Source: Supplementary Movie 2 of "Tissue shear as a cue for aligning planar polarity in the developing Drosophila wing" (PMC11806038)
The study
The authors image the wing epithelium of living Drosophila pupae and ask how tissue mechanics and cell movement relate to the behaviour of the core planar polarity protein Frizzled (Fz) at cell junctions.

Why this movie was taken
It is part of the basic description of cell movement in unmanipulated wild-type wings, here in the distal region of the wing blade. The three panels, left to right, show 24-26, 28-30 and 32-34 hours after puparium formation (hAPF); each has its own printed clock (h:min), with about 15 min between frames. Grey signal is Fz::sfGFP at cell junctions, in confocal projections. Coloured dots are added by the analysis: they mark tracked cells, coloured by the row (image y-axis) they belong to; the lines are their trajectories. By the paper's convention, proximal is left and anterior is at the bottom. No scale bar is shown. Black margins in the left panel are areas without image data.

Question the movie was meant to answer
How do cells in different rows of the distal wing move over about 2 h, and how does this compare between the three developmental stages?

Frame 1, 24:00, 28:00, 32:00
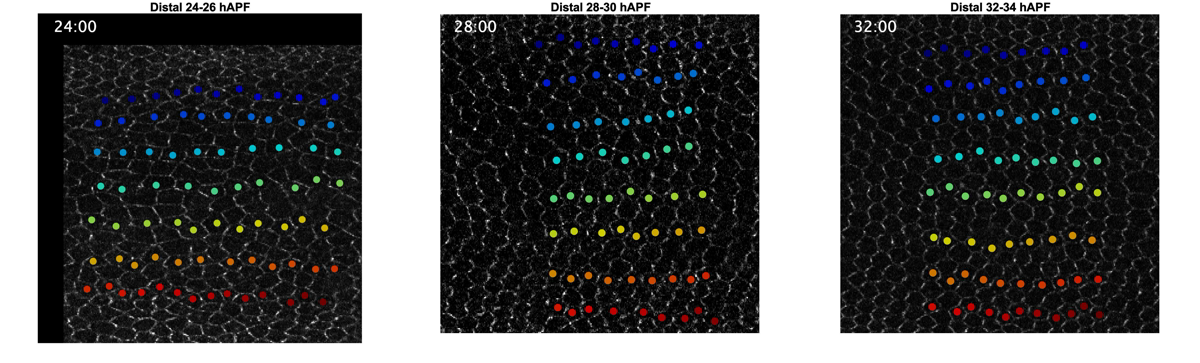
The pupal wing blade is an epithelial sheet whose cells adhere at apical junctions, where Fz::sfGFP marks the core planar polarity protein Frizzled. In other work, Fz gathers on distal cell edges and, across the junction, binds complexes containing Strabismus on the next cell's proximal edge, with Flamingo bridging the two; this later directs each wing hair to point distally. Meanwhile the contracting hinge pulls on a blade whose margin is tethered to the cuticle by Dumpy-containing matrix, so cells flow, elongate and exchange neighbours. Following cells in successive anterior-posterior rows will show whether the distal sheet moves as one block or whether rows slide past each other, and whether this changes with age.

At 24 h, the cells are irregular in shape and size, many stretched along the proximal-distal axis, as expected for tissue under tension. Flatter, more crowded cells toward the anterior and posterior sides may belong to or border veins. Fz is patchy, with many bright stretches on junctions crossing the proximal-distal axis, so polarity is already partly established. In the 28 h and especially the 32 h wing, packing is more regular and Fz forms clearer anterior-posterior zigzags. No motion can be judged yet, because the tracks are only starting.

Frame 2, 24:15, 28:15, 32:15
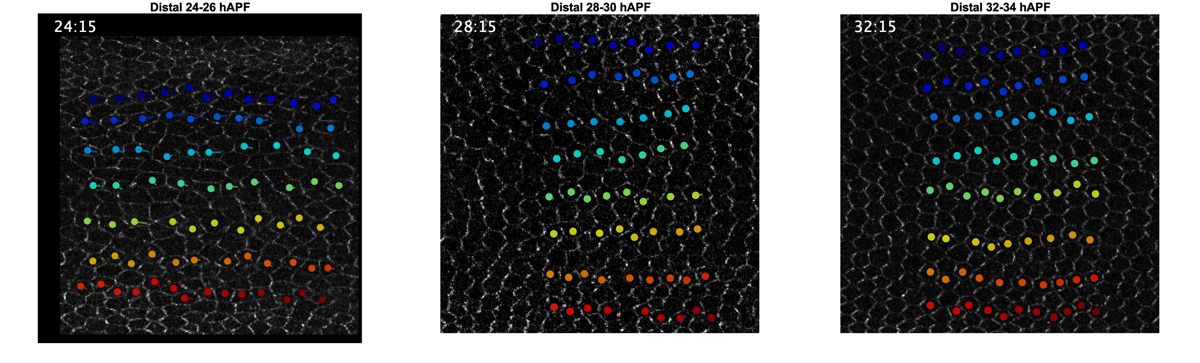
In the 24 h wing the distal sheet is already shearing. About nine in ten tracked cells shift proximally, the direction expected if the contracting hinge pulls on the blade, but posterior rows travel furthest. The two most posterior rows average about 0.4 of a cell length, and roughly half or more at their proximal ends, so these rows also stretch along the proximal-distal axis. Movement falls to about a third of that just anterior to mid-blade, where many cells barely advance, and rises slightly again in the most anterior row. The most posterior rows edge anteriorly while anterior rows drift posteriorly, so the tracked sheet also narrows by about 2%. The image has been realigned between frames, so these differences between rows are safer than absolute speeds.

Sliding at different speeds must be absorbed by cell shape change, neighbour exchange or both; neither can be assigned yet. Uneven steps within a row may reflect local shape change or shifts in the measured cell centre.

Cells at 28 h make smaller, mostly proximal steps, and those at 32 h move about two-thirds as far again, consistent with flow waning with age, though 15 minutes is too short to be sure. The Fz pattern shows no clear reorganisation.

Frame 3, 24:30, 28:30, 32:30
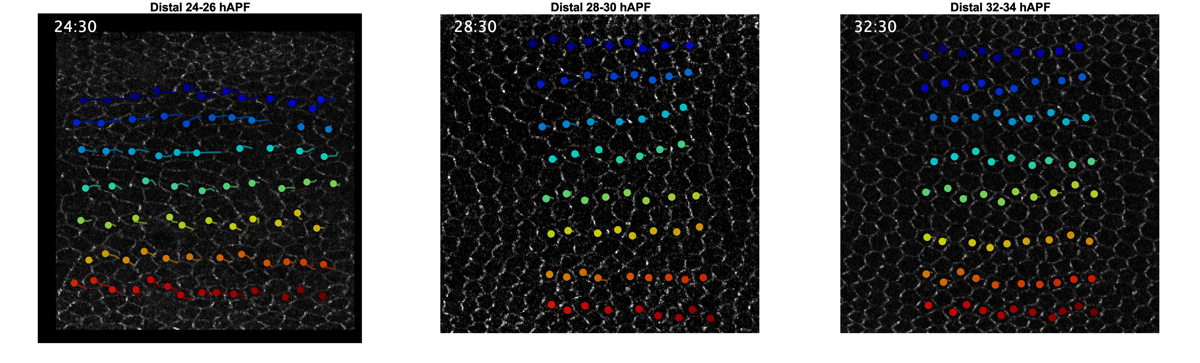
The 24 h distal sheet is still flowing proximally, and more of it now takes part. Mid-blade and anterior rows that lagged before have advanced by steps closer to those of the posterior rows, so the earlier strong mid-blade lag was partly transient. The lead is not confined to the two most posterior rows: the third row includes some of the longest steps, and two of its cells are pulling away from their distal neighbour, so that stretch is lengthening, perhaps by cell elongation.

Rows anterior to mid-blade also drift posteriorly while the row just behind them shifts slightly anteriorly, narrowing the tissue further, to about 3-4% since the start. With proximal-distal tension this would fit convergent extension, but no neighbour exchange can be identified.

At 28 h, flow is slower, about two-fifths of the 24 h pace, and by the tracks fastest in the most posterior rows. Cells at 32 h now advance at the same average rate as those at 28 h, with similar steps in nearly all rows. Fz remains patchy, without clear repolarisation.

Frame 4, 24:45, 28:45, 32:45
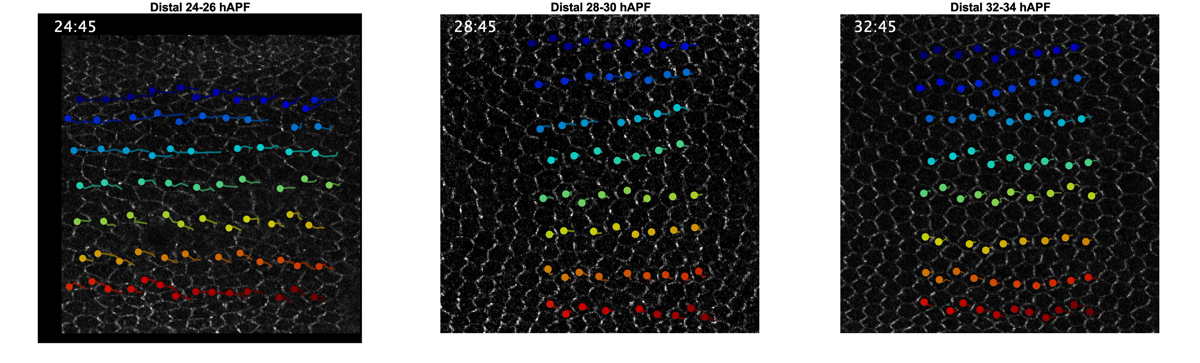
The 24 h distal sheet keeps flowing proximally as a connected but shearing layer. Steps are now similar across most rows, yet the accumulated lead persists: third-row cells have moved roughly a cell length, with the two rows posterior to it close behind, while rows just anterior to mid-blade have gone about half to two-thirds as far. In most rows distal cells now step slightly further than proximal ones, so the earlier lengthwise stretch eases a little. The gap in the third row nevertheless widens a little further, and a new one opens in the second row from the anterior side, where four proximal cells advance well ahead of those behind. Local stretching along the proximal-distal axis, or cells slipping in between, could explain this.

The mid-blade row that had drifted anteriorly has swung back posteriorly, so the tightening between it and the anterior rows relaxes. The sheet as a whole keeps the narrowing it has gained but adds none, so convergence has paused rather than reversed.

Cells at 28 h and 32 h also move proximally, now about half as far again at 32 h as at 28 h, so flow is not simply slower in the older wing. Fz shows no clear repolarisation.

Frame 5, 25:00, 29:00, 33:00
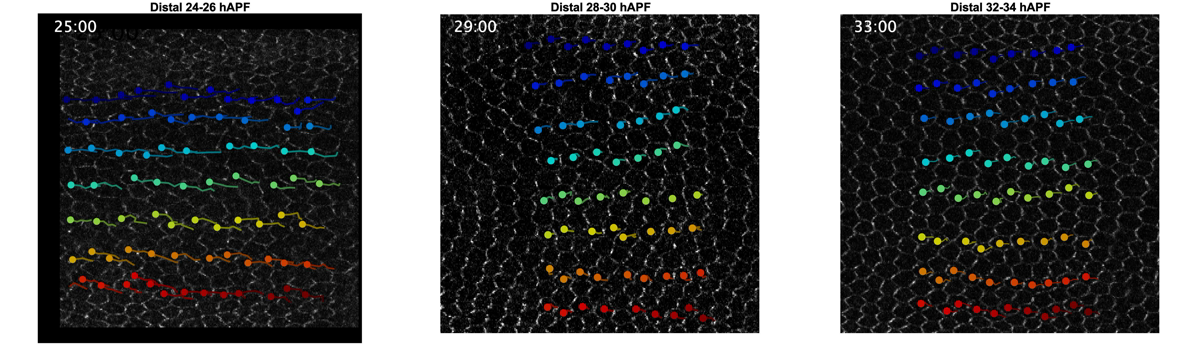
The 24 h sheet lurches forward: its average step grows to about one and a half times that of the previous interval, the largest of the movie so far, with nearly every row taking part. Part of a shared jump could come from realignment, but differences between rows cannot. Rows around mid-blade and anterior to it now outpace the second and third rows from the posterior side, so that part of the shear begins to ease. The most posterior row surges as well and takes over the lead in total distance. The third-row gap has narrowed slightly, so some earlier stretching was probably elastic or uneven timing of movement rather than lasting separation. Proximal, central and distal cells take steps of similar size, slightly longest in the centre.

In the most anterior row, one cell lags while its distal, more posterior neighbour closes on it, so their centres are approaching side by side along the proximal-distal axis. This may be local neighbour exchange, but shape change could do the same, and no junction can be seen to shrink.

At 28 h most of the sheet almost halts, on the posterior as well as the anterior side, while cells at 32 h keep an even, slow proximal pace. The 24 h burst is therefore not a change shared by the other two wings. Fz shows no clear repolarisation.

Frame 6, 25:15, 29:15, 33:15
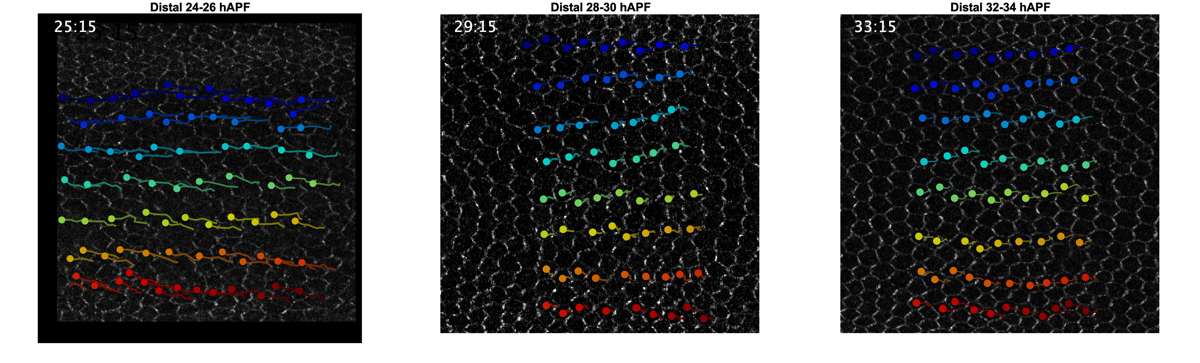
The 24 h sheet continues to flow proximally after its burst, but its speed advantage is no longer posterior. The row just anterior to mid-blade now takes the largest average steps, with the most anterior row close behind, while the two most posterior rows advance only a little over half as far. The earlier lag is therefore being recovered, consistent with cells connected through junctions that transmit load unevenly over time rather than rows slipping freely.

Anterior rows also drift posteriorly while the third row from the posterior side stays level, so the tissue between them narrows by about 2%. The tracked sheet as a whole is now about 5% narrower than at the start. With proximal tension this would fit weak convergence, through cell elongation or exchange.

The approaching anterior pair I flagged has moved slightly apart again, weakening the neighbour-exchange reading. Another staggered pair is converging in the next row, near the image edge where cell centres are less certain. The third-row gap has reopened slightly, suggesting fluctuating strain.

Cells at 28 h move again after their near halt, matching the slow creep at 32 h at about two-fifths of the 24 h pace. Fz shows no clear repolarisation.

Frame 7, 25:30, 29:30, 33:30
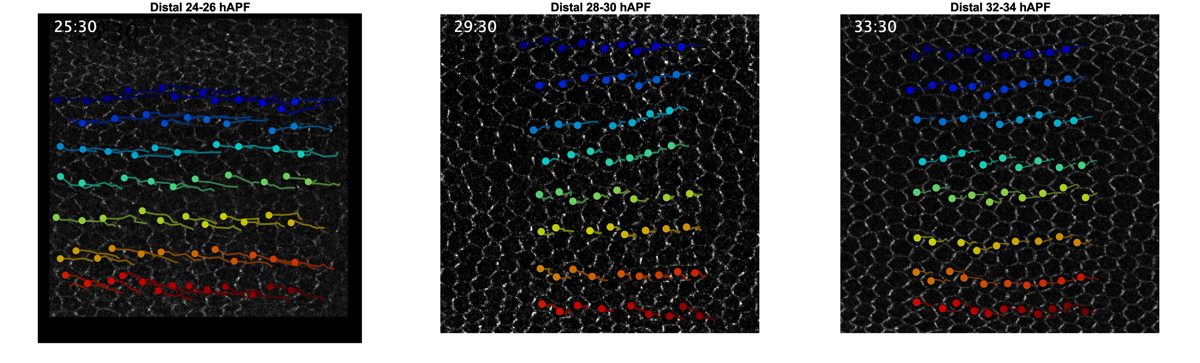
The 24 h sheet keeps flowing proximally, but the faster movement has now shifted to its sides. The two most anterior rows move fast, roughly a third of a cell length, and the most posterior row nearly matches them, while rows around mid-blade take roughly half to two-thirds of such steps. The row that led in the last interval has slowed. Each region of the sheet thus seems to advance in bursts, probably as load passes through connected cells and local resistance gives way.

Neighbours within rows are also unevenly strained. In the most anterior row, two central cells almost stall while those proximal and distal to them advance, spacing widening ahead of them and closing behind. The third-row gap narrows again, confirming fluctuating rather than lasting separation. The sheet narrows by about another 1%, as much as in the last interval, to roughly 6% since the start. This time the gain is between posterior and mid-blade rows, so convergence is continuing but moves from place to place.

Cells at 28 h and 32 h now step at about half the 24 h pace. At 28 h the anterior rows take the longer steps, so there too the fastest region changes with time. Fz shows no clear repolarisation.

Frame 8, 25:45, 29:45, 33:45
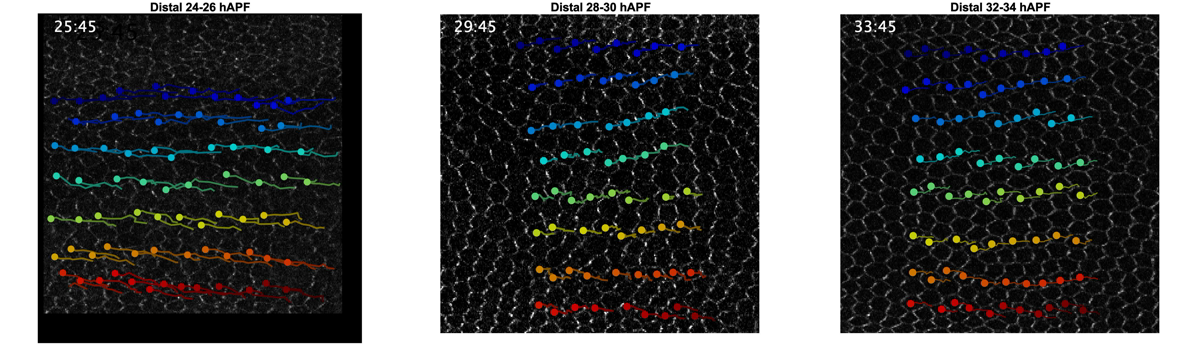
The 24 h sheet keeps flowing proximally, still faster at its sides than in the middle. The most anterior row and the second row from the posterior side are now equally fast, many of their cells advancing roughly a third of a cell length. The second row from the anterior side follows, and the row just anterior to mid-blade moves only a little over half as far. Realignment shifts the whole image, so this contrast is safer than the absolute speed.

The central anterior cells that stalled have resumed with long steps, supporting my reading of bursts. Now the most proximal tracked cell of that row lags and its followers close up behind it, so strain is relocating along the row, probably through connected junctions. In the third row one central cell nearly stops, stretching the spacing ahead and shortening it behind, while the older gap persists.

Mid-blade and anterior rows draw slightly together, but the width of the whole tracked sheet hardly changes, holding the narrowing gained earlier. Cells at 28 h reach their fastest pace so far, about three-fifths of that at 24 h and similar in most rows, and cells at 32 h move a little slower. Fz shows no clear repolarisation.

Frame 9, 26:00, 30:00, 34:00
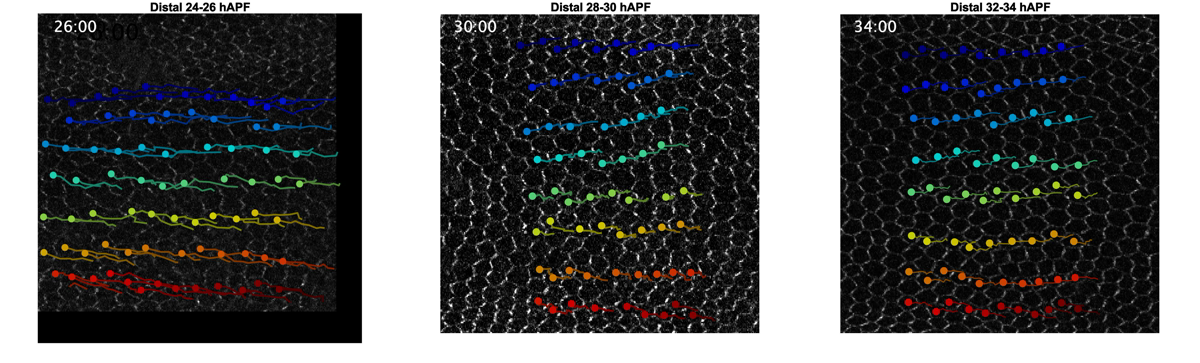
The 24 h sheet keeps flowing proximally to the end. The most anterior row no longer leads: posterior rows and the row just anterior to mid-blade now take the longer steps, and the mid-blade row is slowest. In the third row from the posterior side, proximal cells advance about 0.4 of a cell length while distal ones barely move, so strain is still being redistributed within rows. Over two hours, cells have travelled about two to two and a half cell lengths, with row order preserved. The tracked sheet has also narrowed by about 6-7% but lengthened by only about 2%, so it converged without matching extension within this patch. It therefore behaves as a connected layer deforming in bursts, not as freely sliding rows.

At 28 h, the second to fourth rows from the posterior side take clear proximal steps, and in the fourth row four proximal cells move together, relieving crowding with the cell behind. Many other cells, including the whole second row from the anterior side, seem frozen, but the Fz-marked junctions around them still creep proximally. Their tracks were evidently not updated, so this is not a halt of the tissue. Cells at 32 h keep their even pace.

Total travel at 28 h and 32 h is about a cell length and fairly uniform, consistent with weaker net pull or greater resistance than at 24 h. Fz shows no clear repolarisation during any flow, though the 24 h junction signal has faded by over a third since the start, which makes a small change hard to exclude there.

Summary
The pupal wing blade is a sheet of cells joined at apical junctions, where Fz::sfGFP reports Frizzled. In other work, hinge contraction pulls this sheet proximally against its cuticle attachments, so cells flow, stretch and exchange neighbours. From 24:00 to 26:00 the distal sheet moved proximally throughout, cells travelling about two to two and a half cell lengths. Posterior rows led until about 24:45. Almost the whole sheet then surged, mid-blade and anterior rows began catching up from 25:00, and the sides moved faster than the middle from 25:15 to 25:45. The tracked rows also drew together by about 6-7%, mainly from 24:00 to 24:30 and 25:00 to 25:30, with only about 2% lengthening. The rows kept their order, so the sheet behaved as a connected layer with uneven, shifting strain. From 28:00 to 30:00 and 32:00 to 34:00, cells crept proximally by about a cell length. This fits a weaker net pull or greater resistance, but force was not measured. Fz stayed enriched on many junctions crossing the proximal-distal axis, more regularly in the older wings, with no clear repolarisation.

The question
The movie answers this partly. All rows move proximally at every stage, with the longest tracks by far at 24-26 h (compare 26:00, 30:00 and 34:00). Rows shear past each other early (24:30), but catching up leaves final travel differing only by roughly a fifth, greatest posteriorly and least around mid-blade. The later stages move less, with only a modest lead of the third row from the posterior side at 28 h and little row difference at 32 h. Part of the 28 h difference at 30:00 is false, because many tracks stop updating while the tissue still moves. Flow does not wane steadily: the slowdown falls between the first two windows, and cells at 32-34 h travel about as far as those at 28-30 h. Absolute distances are uncertain because the 24 h image area itself shifts proximally by about half the track length during realignment, there is no scale bar, and each stage has one example.

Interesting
First, flow drops between the first two windows but not clearly afterwards, which could mean that forces in the distal blade reach near balance by 28 h. In the companion movie of the proximal wing, cells still flow at full pace at 28-30 h and slow only by 32-34 h, with steeper differences between rows. This order fits earlier work in which tissue shear declines distally first and ends by about 32 h [PMC4574473]. I am moderately sure of the drop, less so of the plateau. Imaging several wings continuously from 24 to 34 h against fixed landmarks, with laser cuts to estimate tension, would test this.

Second, the fastest region at 24 h changes over time, and gaps within rows open and close. Load may pass unevenly through junctions, perhaps with pulsed myosin. The sheet meanwhile narrows more than it lengthens, so cells may be shrinking apically, or extension may lie outside the tracked patch. I am fairly sure of the unevenness and narrowing, but not of their cause. Faster imaging with segmented membranes and labelled myosin would separate shape change, neighbour exchange and tracking error.

Third, the Fz pattern shows no obvious reorganisation while cells flow and shear. Polarity complexes may be stable, or turn over while keeping their orientation. In other work, bright Fz patches recover little after bleaching at 28 h but much more at 20 h [PMC3094756], so stability is more plausible in the older wings. My confidence is low at 24 h, where the signal fades during imaging. Measuring Fz polarity in tracked cells, with FRAP at individual junctions, would distinguish these.

